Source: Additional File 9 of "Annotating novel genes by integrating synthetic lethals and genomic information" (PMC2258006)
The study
The authors combine budding yeast synthetic lethality screens, using the spindle migration genes arp1 and jnm1 as queries, with other genomic data in a statistical model to choose candidate genes. They then film living strains, each deleted for one candidate.

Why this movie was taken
It belongs to the Kar9 localization assay, one of the follow-up tests. Kar9 is a spindle positioning protein; the assay scores how it is distributed between the two sides of the spindle. The strain lacks YHR127W, a gene of unclear function, and the caption describes a cell in metaphase. CFP-Tub1 (tubulin, marking spindle and microtubules) is shown in red and Kar9-YFP in green. It is a single merged panel; each frame is a maximum projection of 5 focal slices 0.4 µm apart. There are 10 frames at 10 s intervals, described as covering 100 s. No clock or scale bar is visible in the two frames checked.

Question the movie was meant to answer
Where is Kar9 relative to the spindle in a cell lacking YHR127W, and how does its distribution behave over time?

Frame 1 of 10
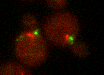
In each budding yeast cell, a short spindle inside the intact nucleus must line up with the bud neck so that one chromosome set enters the bud. From other work, Kar9 binds the EB1 protein Bim1, accumulates mainly on cytoplasmic microtubules from one spindle pole, usually the older, and links their plus ends to the myosin Myo2, which walks along actin cables and draws that pole toward the bud (PMC7895971, PMC3983083). Dynein, with dynactin (including Arp1 and Jnm1), forms a partly redundant pathway, so a gene needed when dynactin is missing might serve the Kar9 route. The test here is whether Kar9 stays asymmetric without YHR127W.

Two budded cells carry compact CFP-Tub1 bars near their necks, consistent with metaphase spindles before elongation. Kar9 is biased but not exclusive in either. In one cell, most Kar9 lies just beyond one spindle end, but about a third forms a weak streak with two foci, running from the opposite end along the mother cortex. It probably coats a microtubule from that second pole, so asymmetry is incomplete; this spindle lies roughly 65° off the mother-bud axis. In its neighbour, Kar9 sits on the bud-facing side, with a weaker spot nearer the neck that could belong to either pole. Cytoplasmic microtubules are not clearly resolved, so Kar9's attachment to particular poles is inferred.

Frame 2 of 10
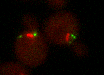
Kar9 redistributes within 10 s while both spindles stay compact, as expected if it rides short-lived cytoplasmic microtubules that grow, shrink and swing. In the cell with the transverse spindle, most Kar9 stays at the same spindle end. On the opposite side, the weak two-focus streak becomes a single, brighter focus by the mother cortex, nearer the spindle than the outermost focus had been. A microtubule from the second pole probably shortened, gathering Kar9 near its tip, although it could also have swung. That pool still holds roughly a third of the Kar9, which supports incomplete asymmetry, although two time points cannot show that losing YHR127W causes it.

In the neighbour, the main Kar9 cluster has resolved into two foci farther from the spindle, probably on separate or splaying microtubules. The weak spot now sits nearer the neck-facing spindle end than the main foci do, so it may belong to the other pole. This spindle looks longer, but tilting into the projection plane is likelier than anaphase elongation over 10 s.

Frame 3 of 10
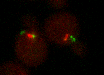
In the cell with the transverse spindle, the weaker Kar9 pool sweeps along the cortex toward the neck while keeping about a third of the Kar9, little changed from before. The microtubule presumed to carry it from the second pole has probably swung or slid toward the bud; in other yeast cells such pivoting depends largely on the Kar9 pathway (PMC3983083). The dominant focus draws back until it overlaps its spindle end, as expected if its microtubule shortened and left Kar9 near the pole, although overlap in projection could look similar. It dims too, but fluorescence is bleaching across the cell, so this is weak evidence for Kar9 moving between poles. Both ends have kept substantial Kar9 for 20 s, strengthening the case for incomplete asymmetry.

In the neighbour, Kar9 stays mostly on the bud-facing side, as a short chain of foci reaching toward the neck, probably along one or more microtubules. The separate weak spot has gone, while the nearby spindle end now shows slight Kar9 overlap, favouring a small pool at that second pole. This spindle has turned further from the mother-bud axis without lengthening, which gives no support to anaphase elongation.

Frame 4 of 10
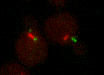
The transverse spindle swings by about 20° toward the mother-bud axis, and its bud-facing pole is the one with less Kar9. Its weaker Kar9 focus has swept along the cortex to the neck and now sits just beyond that end, closer and smaller than before. This would fit a Kar9-bearing microtubule captured near the neck, then sliding or shortening and drawing its pole along, probably through Myo2. Dynein or passive nuclear rotation could also turn the spindle. Most Kar9 stays at the mother-facing pole, just beyond the spindle end, with the other pool still near a third, so an incomplete bias persists but points away from the bud.

In the neighbour, Kar9 gathers into a compact cluster near the neck, separated from the spindle, as expected if it sits at distal microtubule ends. The spindle meanwhile turns almost square across the mother-bud axis, so Kar9 at the neck is not matched by alignment. The cluster lies off the spindle's flank rather than beyond one end, and its pole cannot be assigned. The second pole's earlier Kar9 has faded almost to background, making this cell more strictly asymmetric for now. Both spindles remain short, consistent with metaphase.

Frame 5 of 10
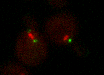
In the neighbour, Kar9 retreats from the neck to the spindle within 10 s. The elongated cluster becomes one compact, bright focus beside the spindle's bud-facing flank, while the spindle barely moves. The likeliest explanation is that the microtubules carrying Kar9 shortened, bringing their tips back together. A firmly anchored, shrinking microtubule would be expected to draw the pole toward the neck, so any cortical or Myo2 link was probably lost or bore little load. The spindle still lies across the mother-bud axis, and the focus is about equally far from its two ends, so it cannot be assigned to a pole. A trace of Kar9 at the bud's far side is too faint to interpret.

In the other cell, the spindle rotates slightly further toward the mother-bud axis. Kar9 persists beyond both poles, dimmer at the neck and stronger on the mother side, so the incomplete, mother-directed bias holds.

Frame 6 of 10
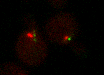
The spindle that had been turning toward the bud swings back across the mother-bud axis, so its alignment was not held. The Kar9 spot beyond its neck-facing end has gone, as expected if that pole's microtubule lost its cortical link or shortened, releasing the pole. Kar9 now forms a row beside the other end: one focus near the pole, one toward the mother and a faint one toward the neck. These probably mark splayed or pivoting microtubules from that pole, making the bias stronger, at least briefly. However, the faint neck focus could be the earlier spot swept across the neck, still belonging to the opposite pole. The spindle also looks shorter, most simply through tilting.

In the neighbour, the single bright Kar9 focus draws slightly closer to the spindle and stays on one side, consistent with a short microtubule or Kar9 near a pole. Its spindle appears foreshortened, so which pole remains unclear. Strong Kar9 asymmetry therefore persists without producing steady alignment over this interval.

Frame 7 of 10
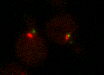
In the cell whose spindle had swung back, Kar9 now concentrates on the neck side. The mother-directed focus and the one beside the pole have gone, leaving one focus with a faint extension toward the bud, while the spindle barely moves and stays oblique. Probably the mother-directed microtubule shrank or pivoted as another carried Kar9 to the neck. The mother-directed bias I described is therefore not a fixed property of this cell. Kar9 looks one-sided, but which pole it belongs to is still uncertain, because the focus sits off the spindle's flank.

The neighbour moves the other way. Its main Kar9 focus dims and shifts to the spindle end farther from the neck, while a weak spot appears near the neck, beyond the opposite end. The spindle has turned and looks longer, probably by tilting into view. The weak spot could ride a microtubule from the second pole, making asymmetry incomplete again, or a long one from the first. Neither spindle shows a sustained pull into the bud.

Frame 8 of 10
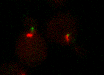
In the cell whose Kar9 had moved to the neck side, Kar9 advances farther toward the bud, now as a tighter, brighter focus with a faint trail leading back to one spindle end. This fits Kar9 at the plus end of a cytoplasmic microtubule that grew or was guided to the neck, probably by Myo2, with some Kar9 along its length. The trail makes assigning this Kar9 to one pole more secure than last frame: it is the end that has held most Kar9 since the start. That end shifts slightly neckward, leaving the spindle more squarely across the mother-bud axis, so any pull so far is small. The opposite pole shows no clear Kar9.

In the neighbour, the weak neck-side spot blurs and dims close to background, but a trace remains slightly farther out, so this second pool is fading or moving rather than clearly lost. The main Kar9 also dims, staying at the mother-facing spindle end, so the bias points away from the bud. This spindle has turned to about 30° from the mother-bud axis with its Kar9-poor end toward the neck, so alignment is improving without Kar9 concentrated at the leading pole. The spindle looks longer and slightly bent, but earlier reversals favour tilting over anaphase elongation.

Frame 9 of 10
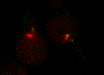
In the neighbour, Kar9 is again clearly on two sites: the neck-side spot, a blurred trace 10 s ago, is compact and holds about a third of the Kar9, while the focus at the mother-facing spindle end persists and brightens. A microtubule probably regrew toward the neck, swung back or returned to the imaged depth. It could come from the second pole, making asymmetry incomplete, but the spot lies off to the side of the spindle, so a long microtubule from the first pole remains possible. The spindle looks short again, further evidence for tilting over anaphase elongation.

In the other cell, Kar9 stays one-sided and near the bud, but dims and separates into a distal focus and a weaker one nearer the spindle. A faint CFP-Tub1 strand appears to run from the Kar9-rich spindle end toward the distal focus, more direct support for a microtubule from that pole. Bleaching accounts for part of the dimming; some Kar9 may also have dissociated or left the imaged depth. The nearby spindle end tips slightly away from the neck, so last frame's Kar9 advance did not produce a sustained pull.

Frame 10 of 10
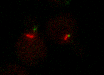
Most Kar9 ends on one side in both cells. In the neighbour, the neck-side spot fades to a trace within 10 s, leaving one compact focus just off the mother-facing spindle end. A microtubule near the neck probably shrank or swung out of the imaged depth, so that pool is intermittent, and which pole it came from stays unresolved.

In the other cell, the bud-side Kar9 gathers into one sharper focus while its total barely changes, so it redistributed rather than recovered. The faint CFP-Tub1 strand still leads toward it from the same spindle end. That end tips no closer to the neck, so this Kar9 still exerts little net pull.

Over the movie, Kar9 without YHR127W was usually biased, but a second site often held about a third of it, and the bias did not always point toward the bud. Both spindles stayed short, consistent with metaphase, and at least 30° off the mother-bud axis. In the study's wild-type movie, three cells keep Kar9 only at the bud-directed end of mostly well-aligned spindles. The contrast suggests weakened polarity, but two mutant cells cannot prove it: in other work, only 59% of wild-type spindles were strictly asymmetric (PMC7895971).

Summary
In budding yeast, Kar9 rides cytoplasmic microtubules and links their plus ends to Myo2, which can draw one spindle pole toward the bud. In both budded cells here, Kar9 kept changing position while the spindles stayed short, consistent with metaphase. In the transverse-spindle cell, most Kar9 lay beyond one end, but a second pool beyond the other held about a third of it from 0 to 40 s. That second pool swept along the cortex to the neck, and the spindle swung toward the mother-bud axis at about 30–40 s, led by the Kar9-poor end. It swung back by 50 s as the second pool disappeared. From 60 s Kar9 pointed neckward, yet the spindle remained transverse at 90 s. In the neighbour, Kar9 extended toward the neck until 30 s while the spindle turned across the axis, retreated to the spindle at 40 s, and occupied the end farther from the neck from 60 s. A neck-side spot was clear at 60 and 80 s and only a trace at 70 and 90 s. Microtubule growth, shrinkage and pivoting probably drove these changes.

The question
The movie answers this partly. Without YHR127W, Kar9 was usually concentrated on one side of the spindle, just off an end or its flank, but asymmetry was often incomplete (frames 1–5 in one cell; frames 1–3, 7 and 9 in the other, where the second pool's pole is uncertain). The bias did not always point toward the bud (neighbour, frames 8 and 10). In the study's wild-type movie, three cells kept Kar9 at the bud-directed end, with no more than background at the far end, and their spindles were mostly within about 30° of the mother-bud axis; here they lay about 30–90° from it. In the study's tvp38Δ movie, Kar9 marks both ends throughout, so these cells look intermediate. The contrast suggests a Kar9 polarity defect but does not establish one. Elsewhere, only 59% of wild-type spindles were strictly asymmetric, and short, early spindles were more often symmetric (PMC7895971). Two mutant cells, tilting, projection and bleaching limit the comparison.

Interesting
First, in the transverse-spindle cell, the Kar9-rich end is probably the same throughout while its Kar9 swings from the cell's side to the neck (frames 1, 6, 8, 10); a faint tubulin strand supports this late (frames 9–10). Pole choice and microtubule direction could be controlled separately. I am moderately confident; a pole marker that distinguishes old from new, such as slowly maturing Spc42-RFP, with faster imaging would test it.

Second, Kar9 reaches the neck region without lasting alignment (frames 8–10). I am confident of the mismatch but not its cause. It need not reflect the deletion: in other work only 44% of asymmetric wild-type spindles were fully aligned, and alignment tracked Kar9's time in the bud (PMC7895971). Here Kar9 reaches the neck but does not settle deep in the bud. Longer movies with a labelled neck, comparing wild type, the deletion and a myo2 mutant defective in Kar9 binding, would help.

Third, the pole that turned neckward was the Kar9-poor one in both cells (frames 4–5 in one, 7–9 in the other). Kar9 at the second pole, dynein or passive rotation could explain this, and the neighbour's flickering neck-side spot might be that second-pole microtubule. Confidence is low; brighter microtubule and pole labels with 1–2 s volumes could decide.

